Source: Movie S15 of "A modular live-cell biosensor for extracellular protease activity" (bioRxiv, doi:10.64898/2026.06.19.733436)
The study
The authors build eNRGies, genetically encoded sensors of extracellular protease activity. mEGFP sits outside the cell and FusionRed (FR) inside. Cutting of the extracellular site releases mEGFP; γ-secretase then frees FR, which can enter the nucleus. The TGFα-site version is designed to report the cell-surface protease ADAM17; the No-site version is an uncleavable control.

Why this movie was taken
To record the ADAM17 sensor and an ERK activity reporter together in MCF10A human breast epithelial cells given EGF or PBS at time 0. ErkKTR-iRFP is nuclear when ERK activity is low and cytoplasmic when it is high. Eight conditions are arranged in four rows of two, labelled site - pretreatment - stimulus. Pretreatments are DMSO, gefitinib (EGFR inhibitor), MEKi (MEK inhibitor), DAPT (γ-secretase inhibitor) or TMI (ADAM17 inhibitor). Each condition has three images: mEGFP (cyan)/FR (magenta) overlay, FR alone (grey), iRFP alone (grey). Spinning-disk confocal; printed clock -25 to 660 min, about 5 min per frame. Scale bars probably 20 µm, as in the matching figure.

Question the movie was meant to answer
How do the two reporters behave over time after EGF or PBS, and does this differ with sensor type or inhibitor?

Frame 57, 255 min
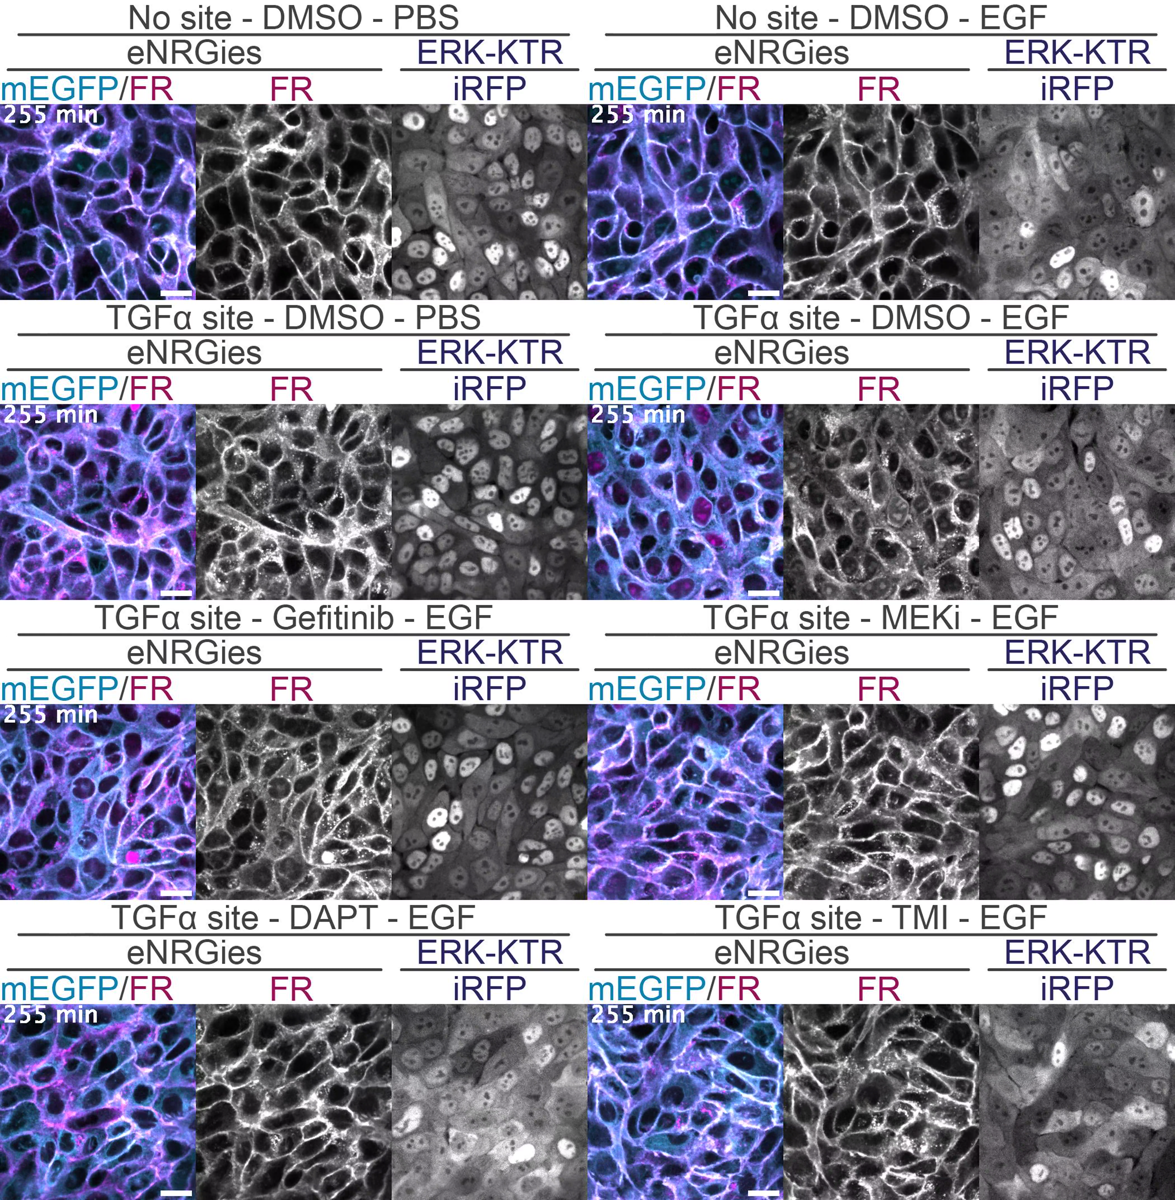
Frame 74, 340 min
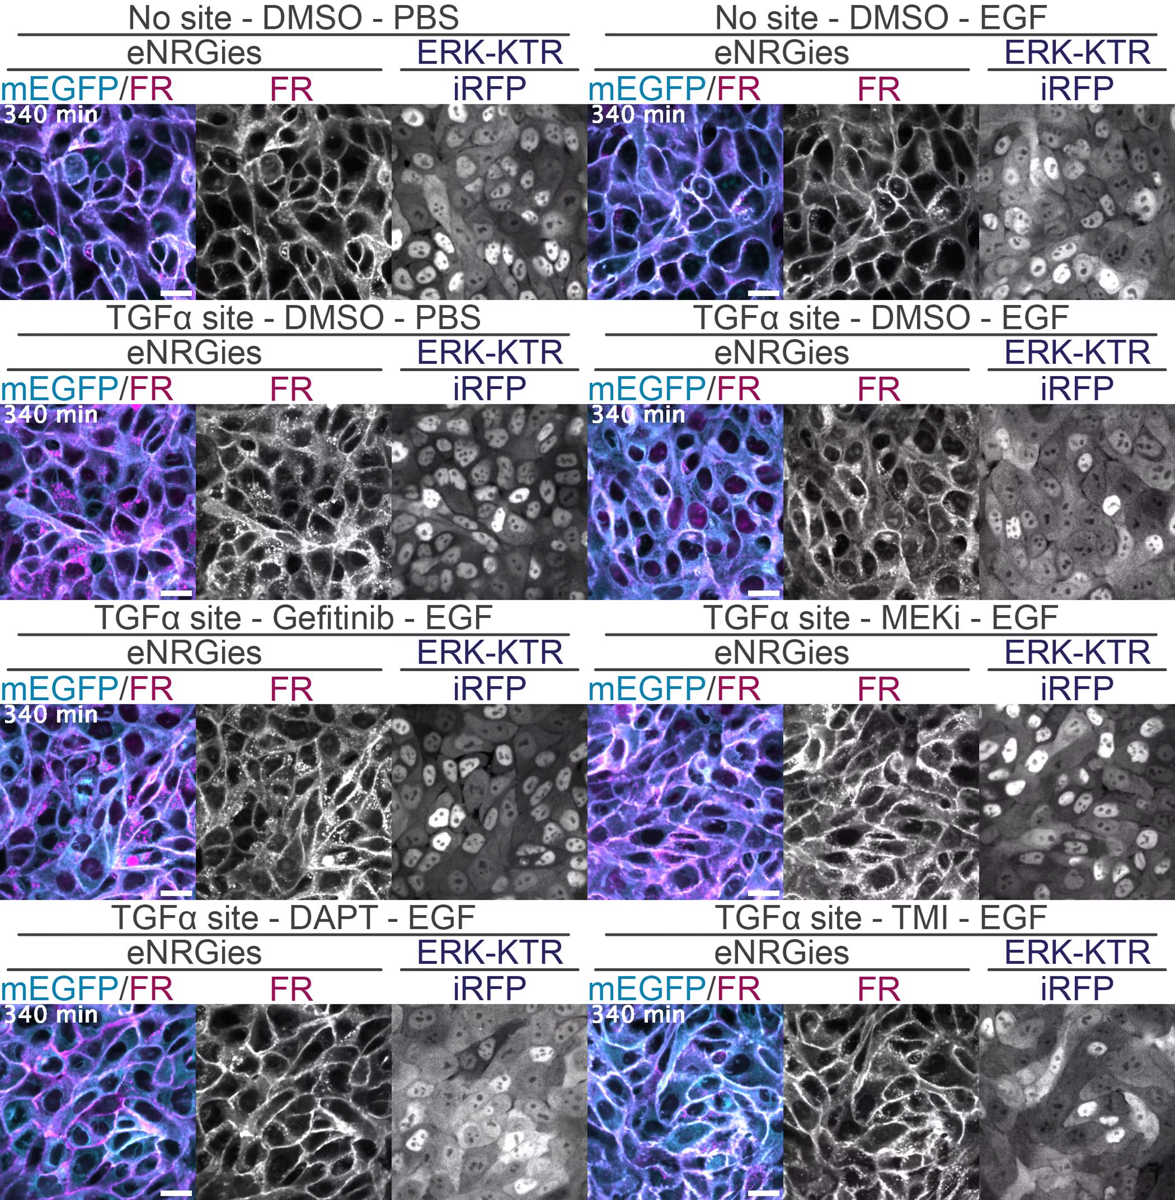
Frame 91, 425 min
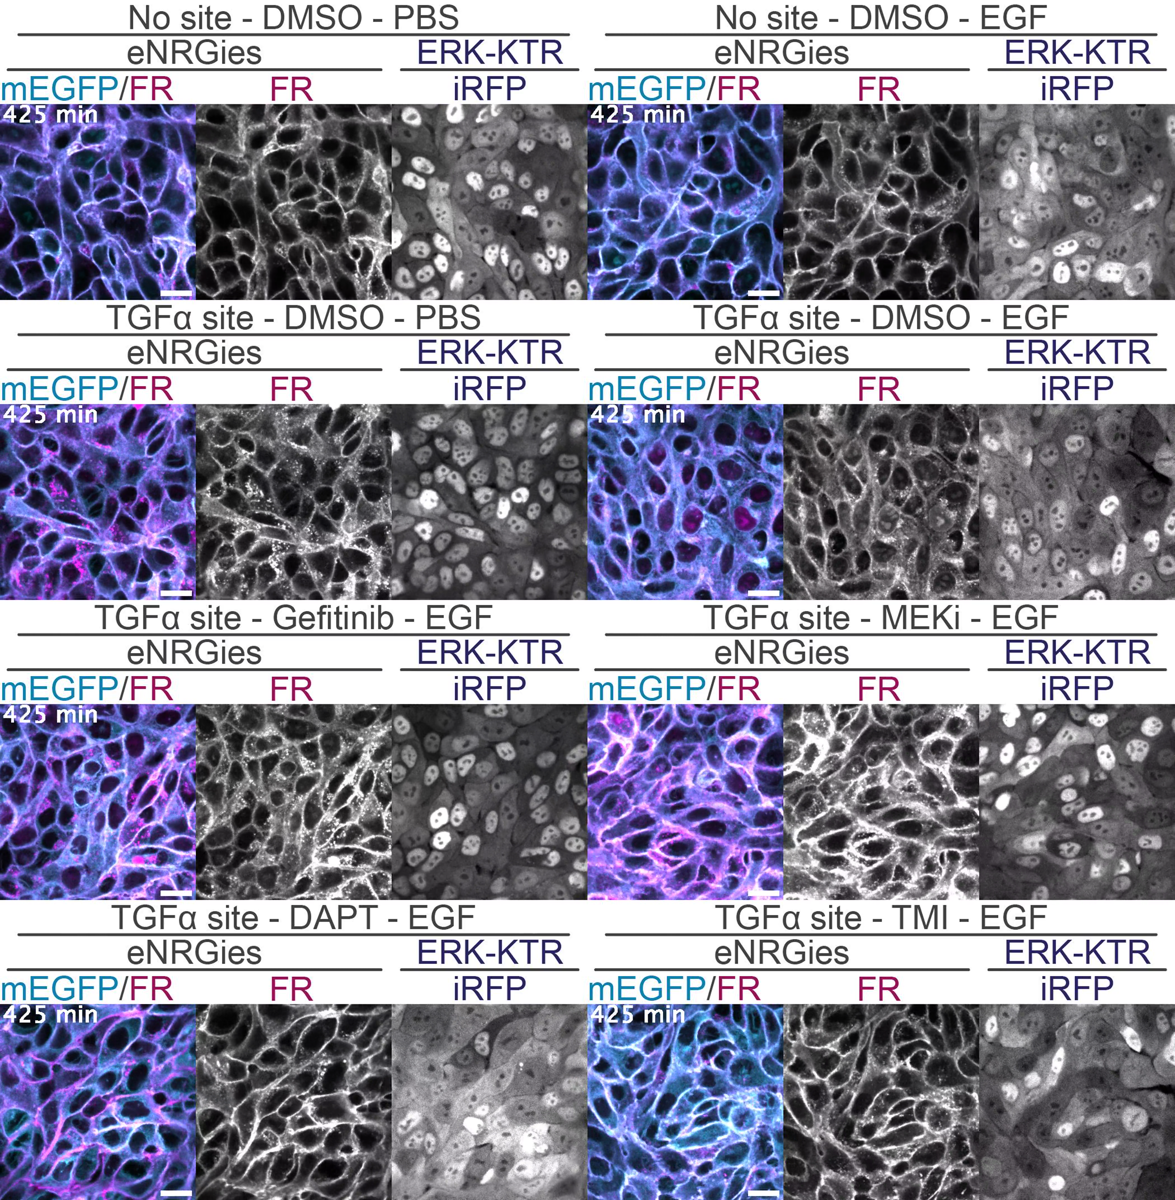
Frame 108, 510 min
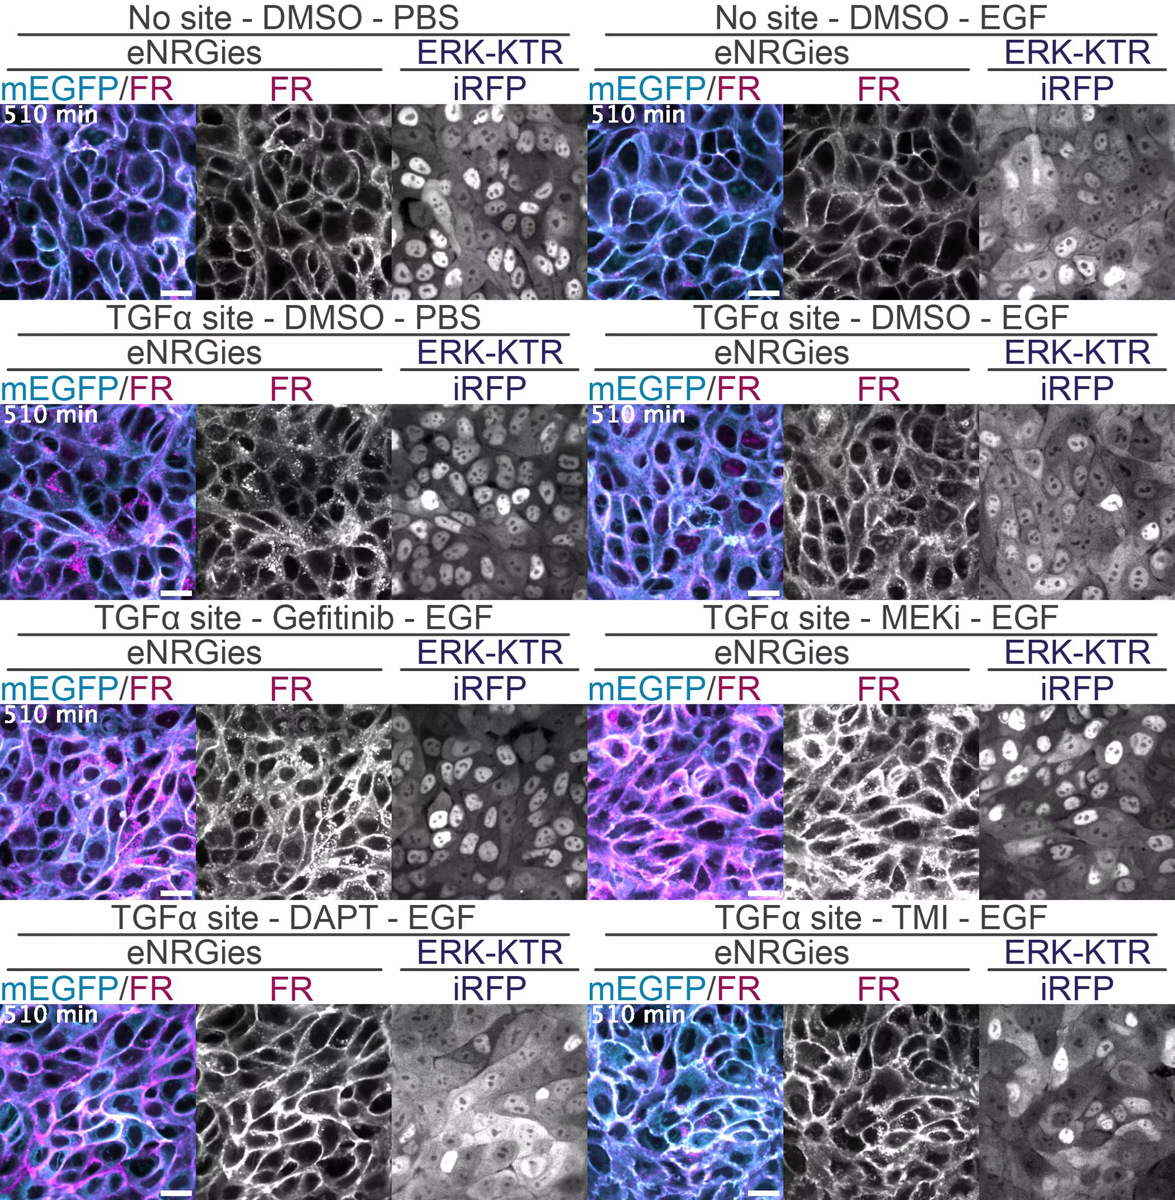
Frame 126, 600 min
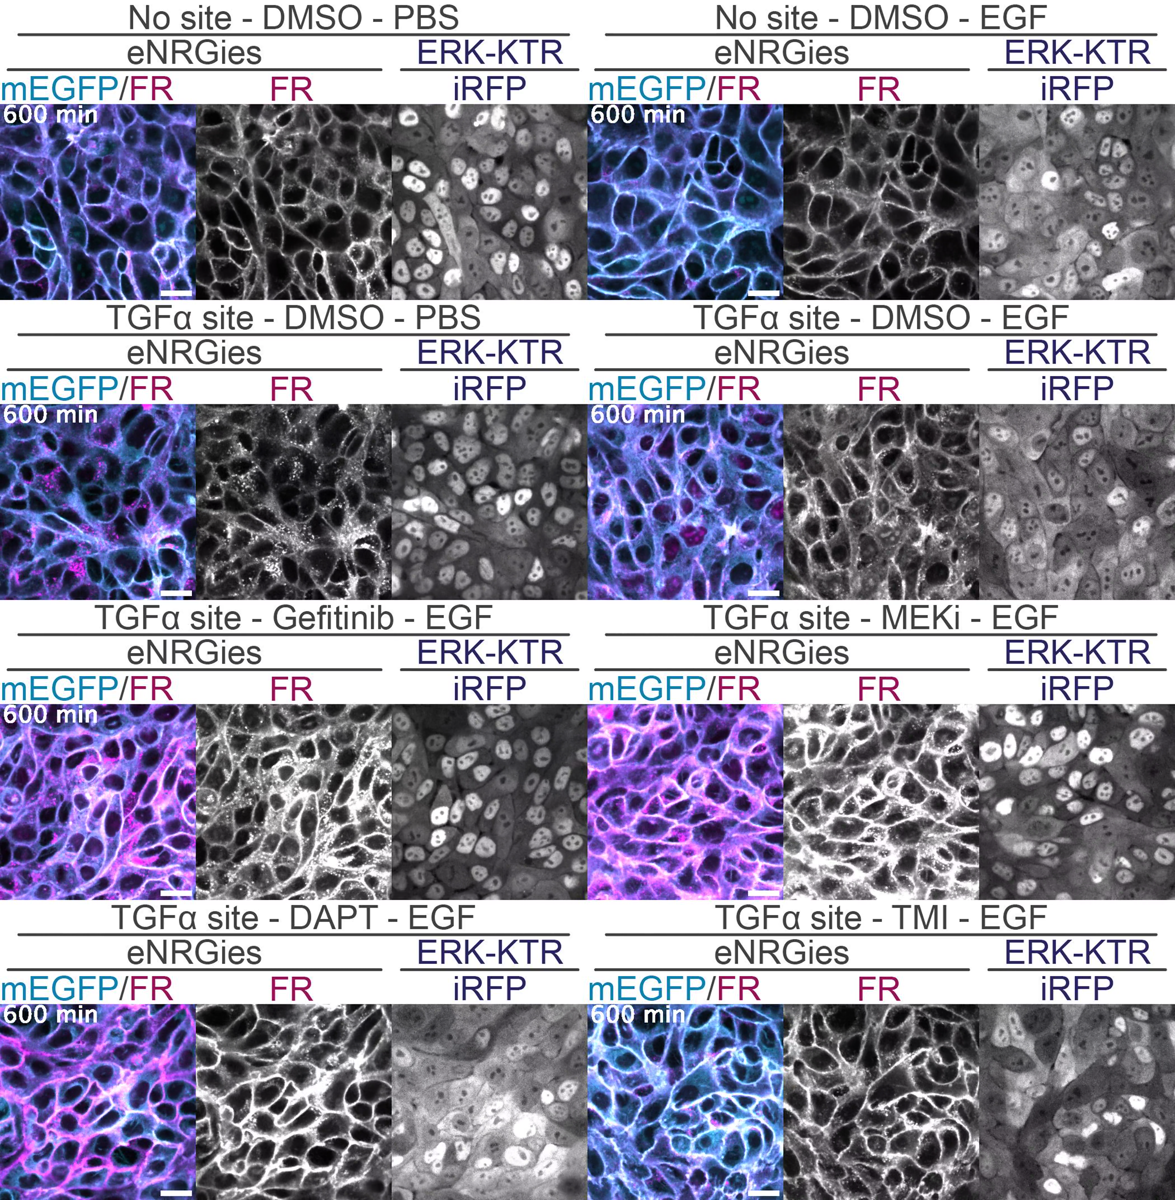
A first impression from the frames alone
Later ERK episodes do not repeat the first burst of nuclear FR. Seen: the first shared ERK activation is followed by strong nuclear FR near 75-90 min, but after about 195 min many nuclei again lack ErkKTR while FR keeps fading or returns faintly in a few cells. Inference: the path from ERK to cleavage may be refractory, may need a strong synchronous pulse, or may lack surface ADAM17 or its partner. Border sensor remains visible, so total substrate loss is unlikely, though lower mature FR could blunt the readout.

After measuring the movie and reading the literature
Later ERK pulses often trigger weaker sensor responses
In one filmed field, the first wave of ERK activity after EGF is followed by a large burst of protease-sensor signal in the nucleus, and later ERK pulses usually give a smaller one, but some cells repeat it fully and the smaller size may partly reflect briefer or weaker ERK activity.

The refractory idea is not established here. The tests that would settle it - a second EGF or PMA pulse, released mEGFP, surface ADAM17 - are not in the movie, and one matching test went against it: when the same cells were compared at equal ErkKTR ratio over the preceding 60 minutes, late FR output was lower in just 8 of 14 (p=0.22).

What is seen is this. EGF switches on ERK in nearly all cells of the TGFα-site panel, and nuclear FusionRed doubles by 75-110 min, then returns to its starting level after about 300 min, while ErkKTR stays at an intermediate level. The first rise occurs in 21/26 tracked cells and in 0/13 uncleavable-sensor and 0/11 TMI cells; some MEKi and DAPT cells also pass the cut because FR drifts upward there. Thirty-four late ERK pulses in 20 cells were followed by a median FR rise of 5 units, only slightly above random windows, against about 45 for the first.

The reader's wording is nonetheless too strong. Nine of 21 responding cells made a late FR pulse at least half as big as the first, and five equalled or exceeded it. Image galleries show both repeating cells and a cell whose repeated ERK pulses gave nothing. Clear late FR pulses (>=20 units) occurred in 8/27 EGF cells and 0/137 cells of the PBS, gefitinib and uncleavable panels, but also in 5/23 MEKi cells, whose FR brightens throughout.

A fall in output per unit ERK is possible. With a 30-min match, late output was lower in 15/18 cells, about half, and ring normalisation or another FR half-life did not remove this; a 50-min delay weakened it to 11/18. Episodes of like duration also gave less, though late ERK was weaker. ErkKTR saturation, loss of cleavable sensor, and additional acute EGF signals remain open.

The authors already describe the large first pulse, its return to baseline by about 200 min and later asynchronous pulses lagging ERK by about 40 min. Their Fig. 7g even shows one ERK pulse without an FR pulse and a late FR pulse larger than the first. In Fig. S10c the nine-sample mean stays well above PBS to 450 min (by eye), so this field fades unusually. Movie S16 is mixed. PMA-induced loss of ADAM17 activity is a precedent, not evidence for EGF. What is left as new is only the matched-ERK comparison, in one field, with one test for and one against.

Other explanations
1. ERK history plus slow read-out, no change in gain. For: 60-min match (8/14, p=0.22); one-gain model overpredicts late FR in just 13/21 cells, p=0.055. Against: 30-min match (15/18) and duration classes; model fits single cells poorly. 40%.
2. Less cleavable sensor or FR (turnover, bleaching). For: ring -15%; No-site EGF ring -28%. Against: ring normalisation leaves ratio 0.56; bigger first responders are not weaker later (rho +0.46). The ring cannot isolate surface sensor. Sole cause 10%, contributor 40%.
3. ErkKTR saturates, so equal C/N hides higher acute ERK. Untested; contributor 40%.
4. Refractory ADAM17/iRhom2. Nearest precedent is PMA only. 15%.
5. Field selection. Fig. S10c mean stays raised in 9 samples; this field fades more. Contributor 50%.
6. Tracking, focus or display artefact. Galleries agree with traces; <1% FR saturation; one stage jump, at frames 5-6. 10%.

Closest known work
Source preprint (opened): reports the large first pulse, return to baseline and later asynchronous ERK-then-ADAM17 pulses; the only thing left is response size at matched ERK. 
PMC5059621 (opened), nearest outside paper: after PMA, ADAM17 shedding is not inducible at 6-12 h and recovers by 36 h, with loss of mature protease; thrombin- and histamine-receptor stimuli do not lower it. Same: weaker shedding after a first stimulus. Differs: PMA, bulk assay, no ERK pulses. 
PMC5656746 (opened): MAPK-phosphorylated iRhom2 supports stimulated shedding; the passages read do not address repeat stimulation. 
PMC9482348, PMC4670727: abstracts only.

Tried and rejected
One-gain integrator model: poor per-cell fit, not used as proof either way. Prominence-based first-pulse detection found just 5 because tracks break at the stage jump at frames 5-6. Late dependence on ERK size was not significant: rho 0.31, p=0.07 for area; 0.04 for prominence. Exhaustion of strong first responders: rejected, rho is positive, +0.46. A specific excess of small late FR pulses under EGF: rejected, MEKi has as many.

